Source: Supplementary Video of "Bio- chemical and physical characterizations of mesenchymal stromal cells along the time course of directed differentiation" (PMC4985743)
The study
The authors use video particle tracking microrheology to measure the viscoelasticity of the cell interior in human bone marrow mesenchymal stromal cells (hMSCs) over 28 days of induced bone-type or fat-type differentiation, alongside cell shape, actin, focal adhesions and gene expression.

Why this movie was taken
It is an example of the raw recordings used for tracking. Fluorescent carboxylated polystyrene particles, 200 nm across (emission about 605 nm), were shot into living cells on collagen-coated glass and the cells were left overnight. Only the particles are labelled; no cell structure is stained. Single grey-scale panel, inverted fluorescence microscope, 100x oil objective. The methods give 100 frames per second for 5 s, which fits the 500 frames, and 0.13 µm per pixel (frame about 130 by 41 µm if not rescaled). No clock or scale bar is visible in the frames shown. The day and type of differentiation, and the number of cells in view, are not stated.

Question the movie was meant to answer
How do individual particles inside the cells move over a few seconds, and can they be followed one by one?

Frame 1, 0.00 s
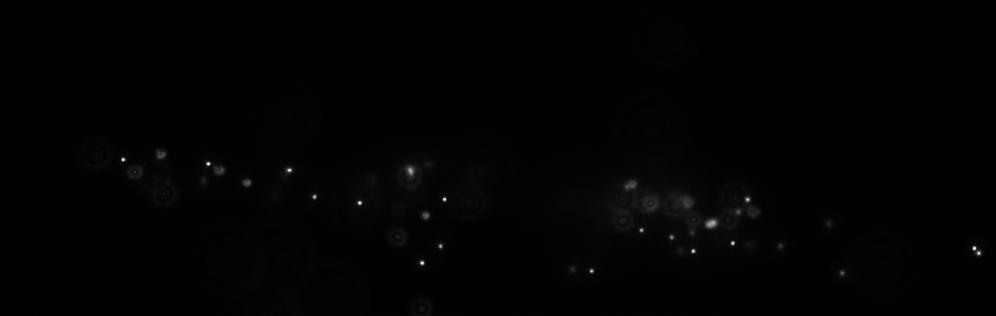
These human marrow stromal cells carry 200 nm particles as passive probes of their interior. The cytoplasm is a crowded fluid threaded by actin, intermediate filaments and microtubules, and packed with organelles. In 3T3 fibroblasts the mesh is put at about 20–40 nm, far narrower than such a particle (PMC2737638), so a particle is usually caged: thermal energy jiggles it while the network pulls back. Motors could add active kicks, but in those fibroblasts blocking myosin II did not significantly change the motion of bombarded beads. A stiffer mesh allows smaller excursions; a more fluid one lets particles wander. Ballistic delivery is meant to bypass endocytosis, so that particles touch the cytoplasm directly rather than riding in vesicles, and the overnight rest lets cells recover. Five seconds is too short for differentiation or crawling to matter much, so the movie should probe local mechanics.

At the start, dozens of particles lie scattered in loose groups, mostly as separate points that could be followed individually. Sharp spots sit at the focal plane, while ringed or hazy ones lie above or below it, so the particles occupy several depths, probably reflecting cell thickness. One elongated bright body in the denser group is probably two or more particles touching, a poor probe. Cell edges and nuclei are unlabelled, so the dark gaps could be cytoplasm without particles or bare glass. One frame cannot show motion.

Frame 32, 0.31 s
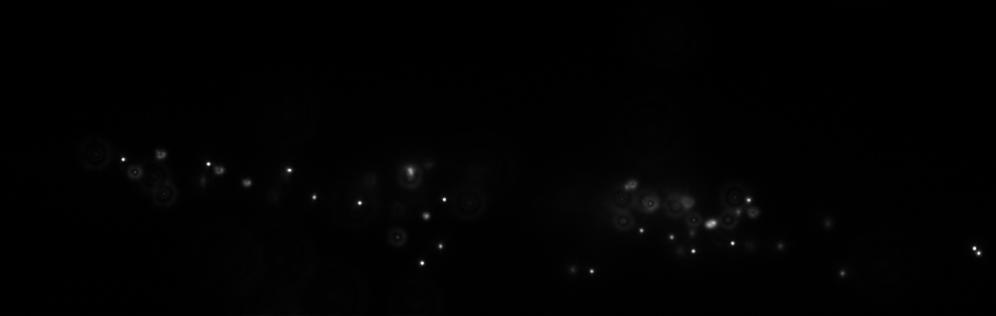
Most particles stay caged. Over a third of a second the typical sharp spot shifts by less than 0.05 µm, whereas a free 200 nm particle in water would typically wander about 1 µm along each axis. The surrounding cytoskeletal mesh and crowded cytoplasm probably hold them. Particles stuck to glass or the cell surface would look equally still, so stillness alone does not prove elasticity.

The hold is uneven. A sharp particle beside the small ringed one, on the far-pair side of the elongated body, has already slid about 0.15 µm, and a dim one between the denser group and the far pair moves about as far toward the group. Their neighbours barely move, so this is local yielding or pulling, not drift. The isolated sharp particle nearest the far pair instead jitters by about 0.04 µm from frame to frame, several times more than the others, without leaving its place, as if its cage or tether is looser.

The ringed particle below the left group widens and fades within about 0.1 s, then is barely detectable, while the ringed particle above it holds its size. Because its neighbours stay equally focused, this particle itself moved along the optical axis. Such speed suggests free diffusion, probably in the medium outside a cell; bleaching would dim the ring without widening it.

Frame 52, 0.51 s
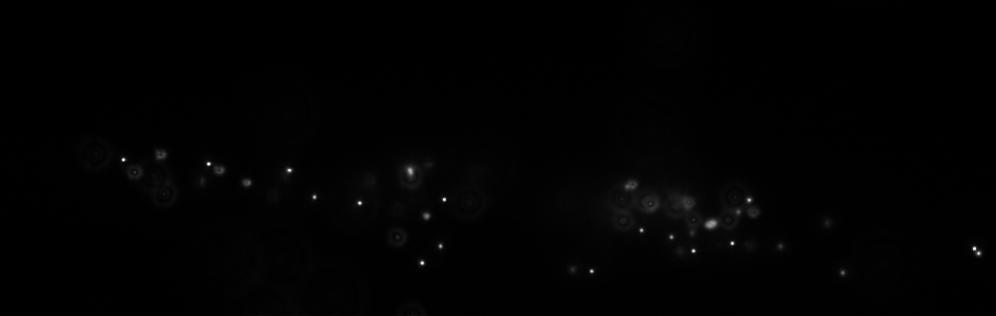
The cells' interior, or whatever surface the particles adhere to, still holds most of them: between 0.31 and 0.51 s the typical sharp particle shifts by less than 0.05 µm, and the close pair at the far edge keeps its spacing of roughly 0.8 µm.

Two particles keep sliding. The sharp one beside the small ringed neighbour gains another 0.07 µm in the same direction, about 0.22 µm from its start, and the dim one beyond the denser group gains 0.10 µm, about 0.27 µm in all. If they are inside cells, their surroundings are softer or are being carried, and motor pulling on a vesicle or on the mesh is possible. Two short runs cannot tell this from slow thermal wandering. The ringed neighbour does not follow, so the movement is confined to about a micrometre.

A very faint, wide ring below the left group shifts irregularly by about 1–2 µm over the interval, close to what free Brownian motion predicts for a 200 nm particle in watery medium. It is probably the particle that defocused earlier, although its faintness makes that identity uncertain. While it wanders, the ringed particle above it stays in place, so stage drift cannot explain the motion.

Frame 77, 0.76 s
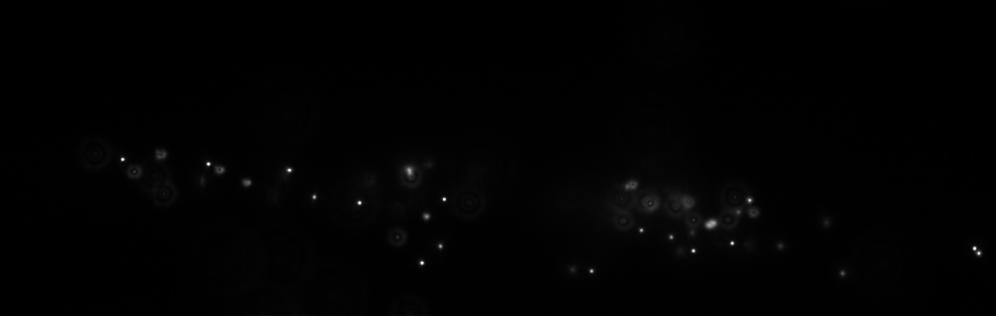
Most particles stay confined through 0.76 s, and the defocused ones keep much the same ring sizes, so they are held in depth as well as sideways. The exceptions continue: the sharp particle beside the small ringed neighbour gains about 0.08 µm more and now sits nearly 0.3 µm from its start, while the dim one beyond the denser group gains about 0.09 µm. Both keep roughly their earlier headings, which would fit a slowly yielding mesh or a steady pull better than rattling inside a stiff cage.

The elongated body in the denser group adds a test of rotation. It keeps its long axis in every frame, whereas a touching pair of 200 nm particles free in water should tumble within tens of milliseconds. It is therefore probably pinned by the mesh, enclosed in a compartment or stuck to a surface. Its two lobes lie roughly 0.6 µm apart, too far for just two touching particles, so they may be close neighbours or a larger clump, blurred by defocus.

The faint wide ring near the lower edge still shifts irregularly, consistent with free diffusion.

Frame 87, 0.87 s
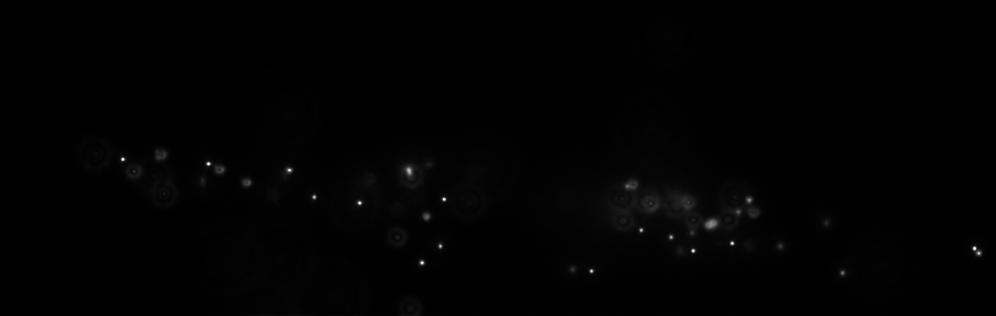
The sharp particle beside the small ringed neighbour stops its outward slide at about 0.8 s and turns back, losing some 0.06 µm by 0.87 s, while its neighbours stay put. Whatever displaced it is therefore at least partly reversible, as expected if an elastic mesh recoils or a pull is released; a chance thermal reversal is also possible.

The particle below the left group again behaves as if free, now chiefly in depth. Its ring near the lower edge is broad at 0.76 s, tightens and brightens by about 0.79 s, then spreads and dims by 0.84 s, so it moves toward the focal plane and back away within tens of milliseconds. Thermal diffusion in watery fluid would carry a 200 nm particle roughly 0.3–0.4 µm along one axis in that time, enough to change its ring. This reversal, with no steady heading, argues against motor transport or settling and fits a particle outside the cells.

The elongated body's two lobes merge from about 0.81 s without turning. Sharp and hazy particles across the field change brightness at the same moment, some up and some down, so a brief shared focus shift explains most of this rather than local cytoplasmic motion.

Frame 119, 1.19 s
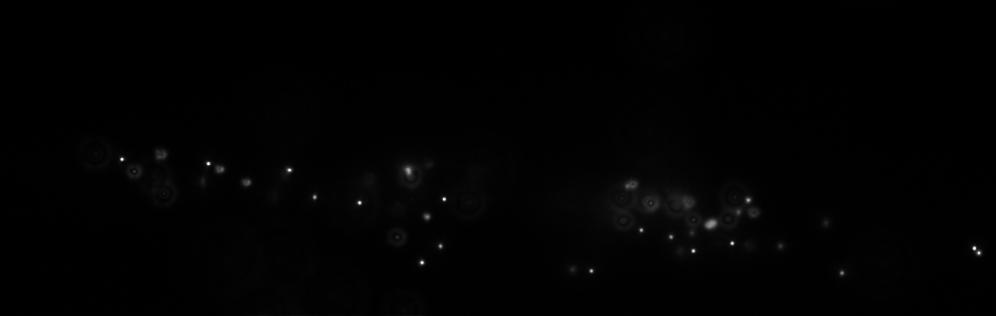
The sharp particle beside the small ringed neighbour completes a round trip: after sliding nearly 0.3 µm outward by 0.8 s it returns about 0.11 µm between 0.87 and 1.19 s, ending roughly 0.1 µm from its start. A recoiling viscoelastic mesh would do this, as would a transient pull that lets go. The outermost sharp particle of the left group drifts about 0.1 µm, and the dim one beyond the denser group reaches about 0.45 µm from its start but is slowing.

The rest stay held. Free wandering grows with the square root of time, yet the typical sharp particle is still within about 0.05 µm of where it began. If such particles were diffusing, their mobility would be more than a thousandfold below that in water. Bombarded beads in 3T3 fibroblasts report a cytoplasm about 2400 times as viscous as water (PMC2737638), so this is plausible for particles inside cells, though adhesion would also do it.

The elongated body keeps its axis, and its lobes largely separate again, so most of the merging was brief.

The free particle below the left group dims, tightens again by 0.98 s, then broadens until barely detectable by 1.19 s. This second back-and-forth in depth again fits free diffusion, probably outside a cell.

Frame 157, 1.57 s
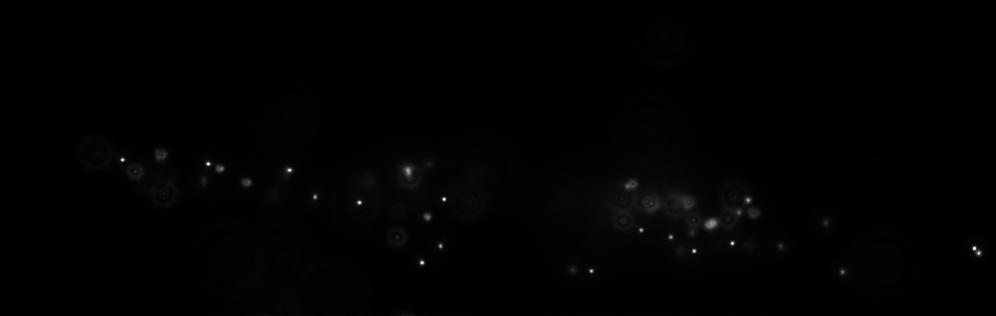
The particles' surroundings keep confining nearly all of them, but several now show how loose that hold can be. Just below the elongated body, a sharp particle creeps steadily in one direction by about 0.09 µm over 0.38 s, while its closest sharp neighbours and the elongated body barely shift. The dim, soft spot between the elongated body and its small ringed neighbour moves a similar distance roughly the same way. Stage drift would move everything together, so these motions are local. If the particles are inside cells, their cages may be softer or yielding slowly, or motors may be pulling the mesh around them. Thermal wandering could also produce short runs like these. The steps are far too small and slow to suggest typical motor transport along a microtubule.

The dim particle between the denser group and the far pair, which had moved about 0.45 µm, adds little here, so whatever moved it has paused.

The freely moving particle below the left group wanders to the lower edge: its ring is cut by the edge by 1.25–1.32 s, all but lost around 1.4 s, and shows again as a glow by about 1.5 s. Hovering at that boundary fits free diffusion, probably in the medium.

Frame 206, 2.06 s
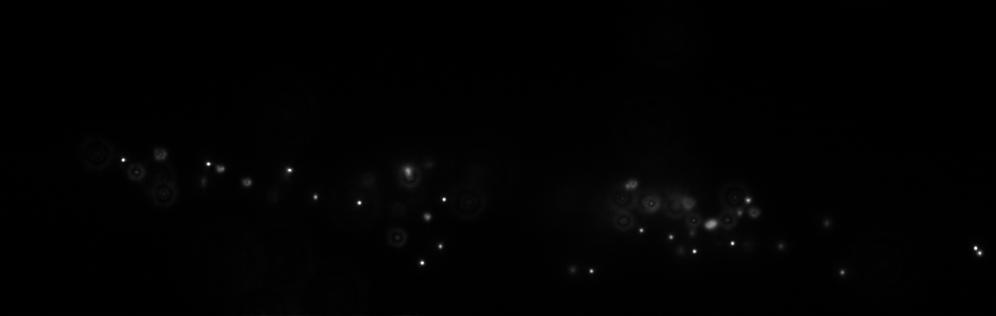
The close pair at the far edge makes a sudden joint move. From about 1.67 s both particles step together by roughly 0.08 µm within a tenth of a second, then ease on to about 0.1–0.13 µm by 2 s, keeping their 0.8 µm spacing throughout. They therefore share one patch of cytoplasm, compartment or surface that shifts as a unit. At the same time the dim particle between them and the denser group moves back by about 0.11 µm, and the soft spot beyond the elongated body also advances the same way, while the left group's sharp particles do not step. A regional tug or release in a connected network could do this, and a disturbance of loosely attached particles could too; a brief field-wide focus shift falls at the same moment.

The particle just below the elongated body keeps creeping, but more slowly, by about 0.05 µm over the half second. This favours a slow yielding or pulling over a fluctuation that quickly reverses.

The cut-off glow at the lower edge persists until about 2.0 s, then is lost. The free particle hovered at that boundary before leaving, as free diffusion would allow.

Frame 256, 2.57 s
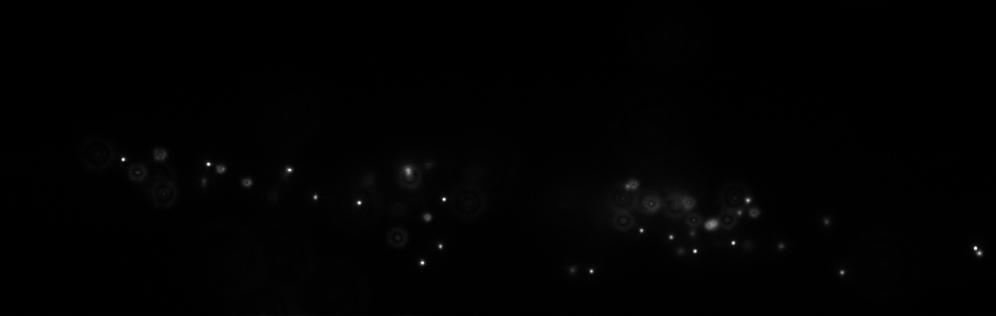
The dim particle between the denser group and the far pair moves again, by about 0.19 µm between 2.06 and 2.57 s. It now travels mainly at right angles to its first run, so it is not following one straight track, although a bent path or a dragged network remains possible.

Most others are still caged, but a patch below the elongated body yields. The sharp particle that has been creeping gains almost 0.08 µm, mostly after 2.3 s, and the next sharp particle on its other side shifts about 0.11 µm in nearly the same direction. The two sharp particles nearer the left group move only about a quarter as far, so stage drift cannot account for it. A small patch of cytoplasm may be moving as a unit, perhaps because motors pull the connected mesh, but independent thermal wandering or movement of a surface they adhere to remains possible.

The creep has run in one general direction since about 1.2 s, which weakens the idea of fluctuation within a fixed elastic cage without excluding it. A hazy particle above gains and loses a central dot with the shared focus flicker. No sharp particle hops.

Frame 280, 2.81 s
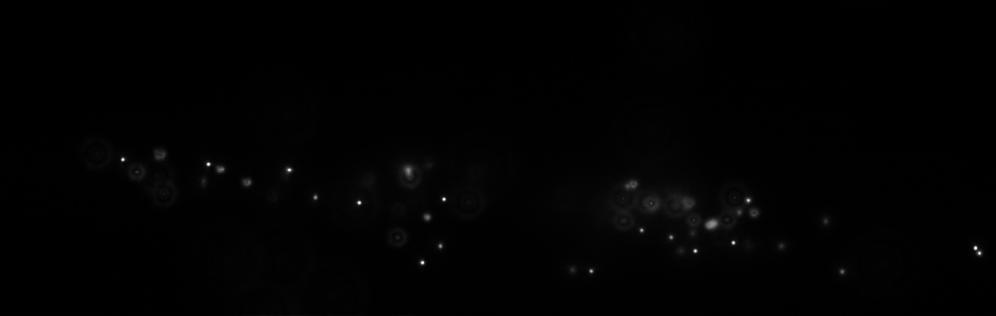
The creep below the elongated body slows but does not stop: its sharp particle gains another 0.05 µm over this quarter second, about the rate of the previous half second once its fits and starts are averaged, while the partner on its other side moves less than 0.02 µm. The two are therefore not simply one rigid patch. It does not spring back. If that particle is inside a cell, continued one-way creep fits a soft mesh that flows slowly under stress, or repeated small pulls. Slow thermal wandering in a very soft cage is not excluded.

The dim particle between the denser group and the far pair keeps going, by about 0.11 µm, and turns back toward the group, so it is now more than 0.5 µm from its start. Its typical sharp neighbours stay within about 0.03 µm, so its surroundings or its attachment differ from theirs.

The elongated body keeps its position and axis, so it is still not free to rotate. Its ringed neighbours change only at the level of the shared focus flicker, so they show no sustained movement in depth.

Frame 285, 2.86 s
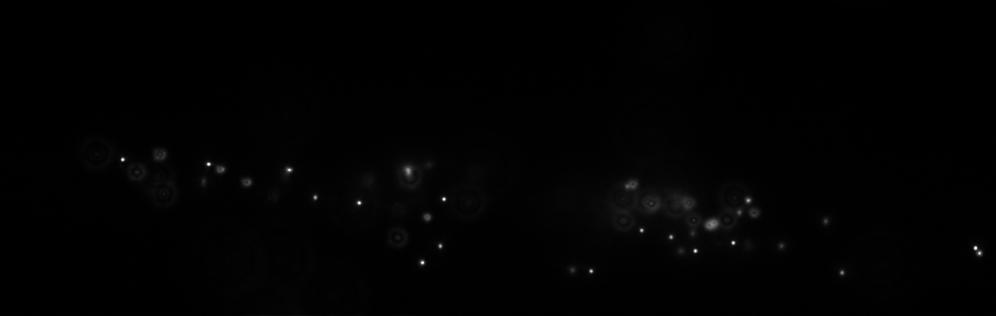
The particles' surroundings do not visibly change over these 0.05 s. The sharp particles stay within a fraction of a pixel, whereas a free 200 nm particle in water would typically wander about 0.5 µm along each axis in that time. The particle creeping below the elongated body neither advances clearly nor springs back, and the dim one beyond the group holds its place. If these particles are inside cells, their cages are holding on this timescale, and the slow movements seen over tenths of a second are too slow to show.

The elongated body keeps its axis, but it broadens slightly and its inner texture becomes clearer by 2.86 s. Hazy particles in the distant left group also look a little more ringed, so a small focus change across the field is likelier than local cytoplasmic motion. The same cause explains most of the earlier merging and separation of its lobes.

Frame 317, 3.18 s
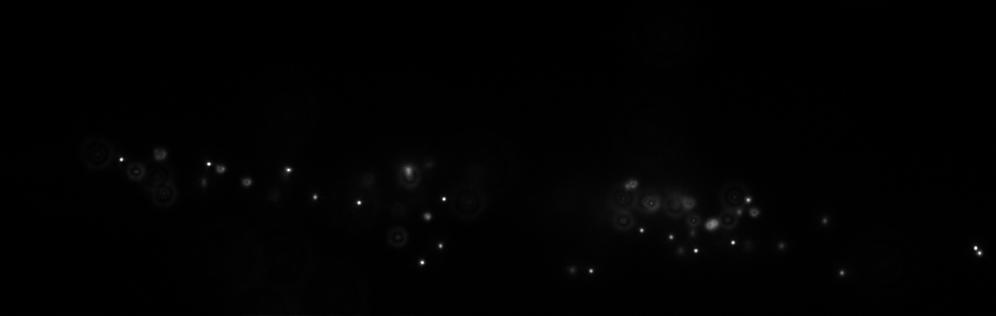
The outermost sharp particle of the left group breaks from its place, running about 0.17 µm outward, away from the denser group, between 2.86 and 3.18 s. A second sharp particle of the left group, farther in, shifts about 0.1 µm the same way, while those between and beyond them barely move and the ringed particle beside the first does not clearly follow. So the movement is patchy: if they are inside a cell, some strand of the network may be pulled or may give way while the mesh around it holds.

Below the elongated body the creeping particle gains about 0.07 µm in the opposite direction, and the sharp one on its other side drifts slightly back, so the idea of a patch moving as a unit loses support. The dim particle beyond the denser group moves about 0.12 µm more toward the group. Opposite motions rule out stage drift as the sole cause.

Sustained one-way runs like these are unlike rattling in a stiff elastic cage. Yielding of a soft mesh, intermittent motor activity or movement inside a vesicle would all fit. The elongated body keeps its axis and most rings show no lasting change in depth.

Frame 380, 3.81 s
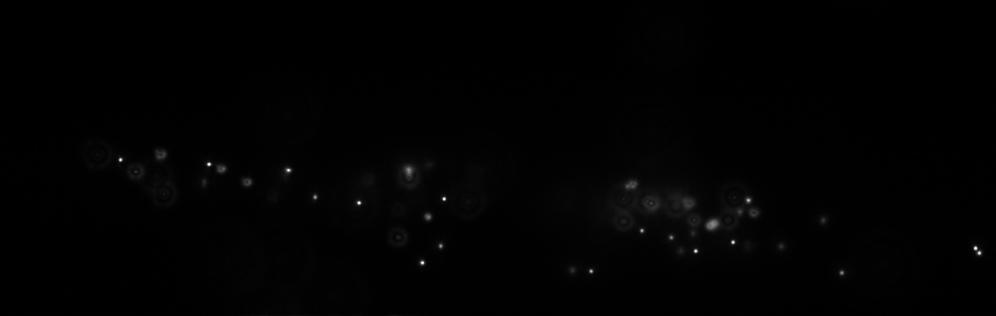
The dim particle between the denser group and the far pair makes one of its longest runs, about 0.23 µm toward the group over 0.63 s, and is now nearly 0.9 µm from its start. The outermost sharp particle of the left group also continues outward by about 0.12 µm. Neither springs back. Steady headings over a second or more suggest that something carries or drags them, such as a motor-pulled vesicle or a slowly moving strand of mesh; loose attachment outside a cell is also possible.

Elsewhere the confinement persists. The creep below the elongated body pauses, with its sharp particle moving no more than about 0.04 µm and not returning appreciably. The soft spot between the elongated body and its small ringed neighbour edges toward that neighbour by about 0.07 µm, mostly after 3.4 s, while the sharp spot beside it barely moves sideways, so its surroundings may be locally compliant, though defocus makes its centre less certain. The elongated body keeps its axis.

A faint glow returns at the lower edge below the left group from about 3.3 s and comes and goes, so a free particle is probably again wandering just outside the frame.

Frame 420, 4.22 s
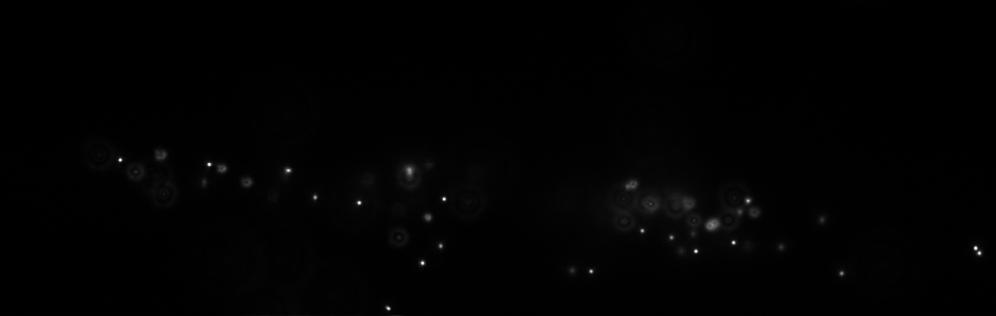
A particle moving freely comes into sharp view, giving a direct contrast to the held ones. At the lower edge below the left group, the blurred glow brightens from about 3.9 s, a sharp spot appears by about 4.05 s, and by 4.22 s it has moved inward. Between 4.14 and 4.22 s it travels roughly 0.8 µm, typical of a 200 nm particle diffusing in watery fluid. It is probably in medium beside the cells, and may be the wanderer that left earlier, although its time out of view leaves that unproven.

Because it is now nearly as sharply focused as the still particles, they share a similar depth, so their stillness reflects local caging or adhesion, not something about that focal plane. Most stay within about 0.05 µm.

The dim particle between the denser group and the far pair continues toward the group by about 0.18 µm. Next to the elongated body, the soft spot that drifted after 3.4 s neither continues nor returns. The body keeps its axis but broadens and dims from about 3.9 s by more than the shared focus flicker, so it may be moving slightly in depth.

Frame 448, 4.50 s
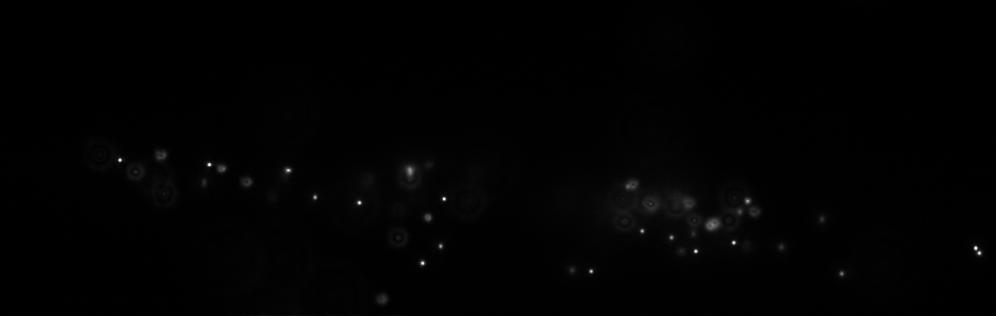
The free particle below the left group keeps diffusing in three dimensions, while the particles' surroundings hold most of the rest. From sharp focus at 4.22 s it blurs into a disc by 4.27 s, opens into a ring by 4.31–4.41 s, then partly tightens to a compact disc by 4.45–4.50 s, so it left the focal plane and came partway back. Sideways it steps irregularly, reverses once, and ends about 1.4 µm away, close to what a 200 nm particle in watery fluid would typically cover in 0.28 s. Having no steady heading argues against motor transport. It is probably in medium outside the cells, and its track would report that fluid's viscosity, not the cytoplasm's.

The ringed particle above it keeps its ring size and shifts at most about 0.1 µm, so a stage or focus change did not cause the excursion. Most sharp particles move less than 0.05 µm. The one beside the small ringed neighbour is an exception: it shifts about 0.07 µm, while the dim particle beyond the group gains a little less than 0.1 µm, now turning sideways. The elongated body keeps its axis and is slightly broader again, which still suggests a slow movement in depth.

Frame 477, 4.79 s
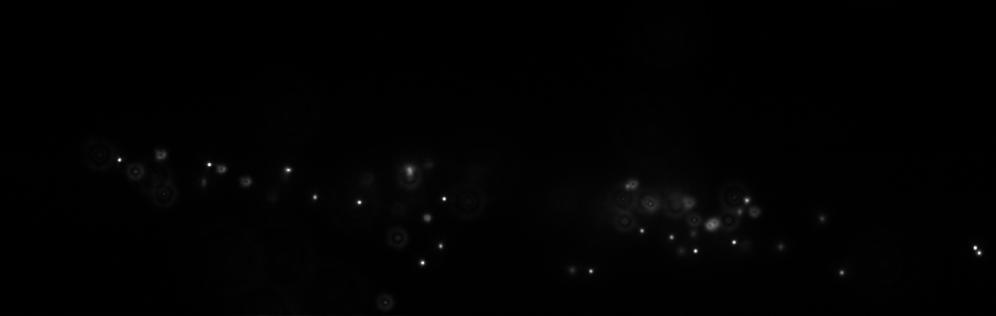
The free particle below the left group keeps diffusing, mainly in depth. It spreads from a disc into a ring by 4.60 s, tightens by 4.65 s, widens into a faint ring by 4.74 s and partly recovers by 4.79 s. Two reversals within 0.3 s argue against settling or motor transport. Sideways it reverses too, ending only about 0.6–0.7 µm away; free diffusion in water would typically give about 1.1 µm along each axis, but one short track varies enough that this need not mean hindrance.

Among the held particles, the sharp one beside the small ringed neighbour slides about 0.1 µm back the way it first came, crossing its starting position along that axis. It has thus gone out, rested and returned, which fits a soft viscoelastic surrounding, perhaps nudged by motors, better than a rigid cage or glue. One of the far pair also moves about 0.05 µm, and its partner half as far. The shift shared by the whole field is only about 0.03–0.04 µm, so slight stage drift accounts for little of this, and the particles are responding to local conditions. The elongated body keeps its axis, and no cage visibly opens.

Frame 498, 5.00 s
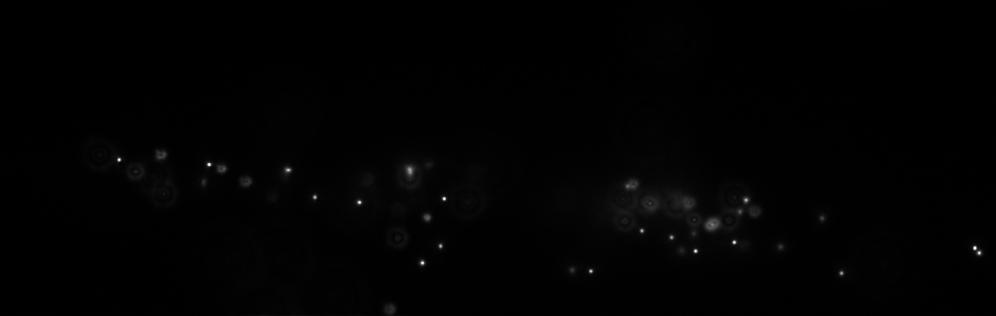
The free particle below the left group keeps diffusing, while the cells' interior, or a surface the others adhere to, holds most of the rest to the end. The free one tightens from a ring at 4.79 s to a compact disc by about 4.9 s and roughly stays there. A shared focus shift at that moment also widens the ringed particle above and the elongated body, so part of this change in depth is only apparent. Sideways it wanders unevenly, ending about 1.1 µm away toward the lower edge. In 0.21 s, a 200 nm particle in watery medium would typically cover about 1 µm along each axis, so the shorter path at 4.79 s was probably chance rather than hindrance.

The sharp particle beside the small ringed neighbour slides another 0.1 µm, still heading back past its start. The elongated body keeps its axis, but is clearly broader and dimmer than at the beginning, so it has probably moved in depth.

Free particles would typically wander about 5 µm per axis in 5 s. Most of these ended less than 0.2 µm from their start, but the outermost one of the left group moved about 0.5 µm and the dim one beyond the denser group about 1.2 µm. They can be followed individually, but only knowing which lie inside cells would turn their confinement into cytoplasmic viscoelasticity.

